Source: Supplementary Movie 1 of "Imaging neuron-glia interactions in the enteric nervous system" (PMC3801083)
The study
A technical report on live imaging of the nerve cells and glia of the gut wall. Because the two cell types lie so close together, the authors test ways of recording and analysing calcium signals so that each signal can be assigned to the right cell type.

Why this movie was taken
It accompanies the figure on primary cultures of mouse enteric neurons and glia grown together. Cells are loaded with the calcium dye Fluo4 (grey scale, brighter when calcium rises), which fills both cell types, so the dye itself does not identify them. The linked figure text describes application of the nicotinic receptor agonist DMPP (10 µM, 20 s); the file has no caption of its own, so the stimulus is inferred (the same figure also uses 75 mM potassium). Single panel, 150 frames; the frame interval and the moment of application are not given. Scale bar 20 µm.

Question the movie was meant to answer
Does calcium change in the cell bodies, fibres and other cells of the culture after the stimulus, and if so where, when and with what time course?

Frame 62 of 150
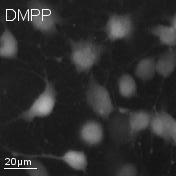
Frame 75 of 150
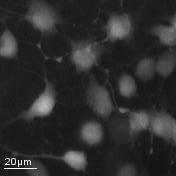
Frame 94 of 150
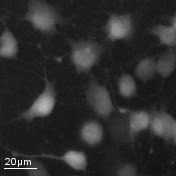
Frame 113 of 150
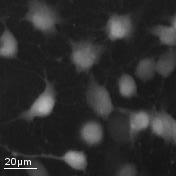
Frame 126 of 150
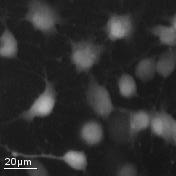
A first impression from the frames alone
Sequential slow calcium rises: one soma clears while its neighbour goes on filling. The soma beside the large varicosity rises from about frame 58, peaks about 65% above resting around 110-116, then falls to about 23%. Its right-hand neighbour creeps up from about frame 61, steps up around 117-119 just as the first begins to fall, and ends about 54% above resting. The opposite directions exclude bleaching or focus as the common cause, and neither follows individual axon bursts. A delayed cell-to-cell signal (released ATP, or a gap-junction wave as known in enteric glia) could give this handover, as could two cells with different thresholds responding to one trigger. A direct wave crossing the shared boundary would be expected to take less time than the roughly 55-frame interval to the second step.

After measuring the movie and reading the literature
Touching glia: slow rises, separate time courses
After a drug excites nerve fibres in a dish of gut nerve cells, one pair of touching, probably glial cells begins a slow calcium rise within about 1 to 5 seconds of each other and then diverges, so the late handover suggested is not supported, although early spread between them is not excluded.

No test of mechanism is possible here: the movie has no marker for the right cell, no antagonist, no gap-junction block and no unstimulated control. What follows concerns one pair of cells in one movie.

When DMPP excites the fibres, the axon flares at frame 32, and some round cells then fill slowly with calcium. Two adjoining somata at lower right do so most strongly. The first reader's description holds: the left rises from frame 58, peaks at 111-116 and falls to about a third of its peak; the right creeps up, steepens near 115 and ends high. Scatter is too small to make the right rise (1 grey level against 19), and opposite late directions exclude bleaching or focus as the cause. Percentages depend on display scaling: the paper plots the left cell at about +30%.

The late handover is not supported. The right cell was already rising about 50 frames before the left turned over, and its parts change slope together. Of 14 somata measured, 10 gain more than 3% after frame 58, first crossing at frames 59 to 144. Neighbours answering neuronal activity with their own kinetics is the simplest account, at about 70%; the trigger being shared, or being ATP, is inferred from the authors' text.

Several measurements count against a pure parallel response. The left leads by every criterion: 2 frames by breakpoint, but 3 to 10 by thresholds. With the field-wide dip fully subtracted, the right onset is uncertain from 51 to 75. Over about 10 um the lead means roughly 2-10 um/s, which overlaps reported astrocyte waves. Within the right cell, early signal appears slightly sooner on the near side, though half-rise times are flat. Early spread is therefore open. The right cell's sharpest acceleration also coincides with the left's turnover. Against giving that weight, a process about 80 um away rises at 113.5, and in Movie 4, 0 of 1 comparable movie, four glia start together without alternation.

The source paper already uses these cells: Fig. 3E trace 4 is the left soma, called glial, and Fig. 3D shows both as secondary responders. Only the right trace and the pairwise timing are unplotted. Late glial responses, 14-20 s, are known elsewhere. Conclusion: real, mostly in the paper, late handover unsupported, early spread untested.

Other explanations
1. Early spread from left to right by ATP or gap junction (about 15%). For: left first, about 1-5 s over 10 um, i.e. 2-10 um/s, which overlaps the 9 um/s distal astrocyte wave; weak gradient at 25%. Against: gradient absent at 50%; threshold times favour the faster, larger riser; breakpoint CIs overlap. 2. Late handover near frame 115, the first reader's emphasis (about 7%). For: turnover and acceleration coincide. Against: the right cell was rising long before; 28 s from its onset is slow for 10 um; the right cell's five sub-regions change slope together at 114-114.5. 3. Shared late event at frames 113-118 (about 8%, and compatible with the main account). For: a process about 130 px (80 um) away rises at 113.5 and soma (76,158) breaks at 118.2. Against: of four control traces in a check, only the process passed the kink threshold. 4. Scatter making the early right creep: needs 25-35% spill against about 3% measured; under 5%. 5. Bleaching, focus or codec as the sole cause: under 2%, opposite directions and flat background.

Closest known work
PMC3801083 (opened): nearest; same cells, same movie, delayed glial transients with different timing. Left as new: only the right cell's trace and the near-115 coincidence. PMC5403822 (opened, passages): mouse submucosal glia respond 20.5 s after nerve stimulation and 14-16 s after a VPAC1 agonist, purinergic; no neighbour-pair timing in the passages read. PMC4639702 (opened, passages): glial activity outlasts neural activity; cites peaks about 40 s after reflex stimulation. PMC5640625 (opened, passages): astrocyte waves at 9-23 um/s. PMC12478476 (opened, passages): heterogeneous glial responses and ATP release through connexin-43; cites Zhang 2003 on waves in cultured enteric glia, which was not found to open.

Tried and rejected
Scatter: at the measured 3% spill the right onset stays at 58.2; 25% or more would move it to 64-75. Near-simultaneous onset, my first headline: withdrawn as a firm claim, because threshold criteria give 3-10 frames and full dip subtraction leaves 51-75. Absence of a front: weakened by the 25% gradient. Small left steps at bursts are likely the overlying axon (high-pass correlation with varicosity 0.51, right 0.0); two of six left sub-regions gave no clean onset break. Burst-driven right acceleration: no burst between frames 90 and 128.

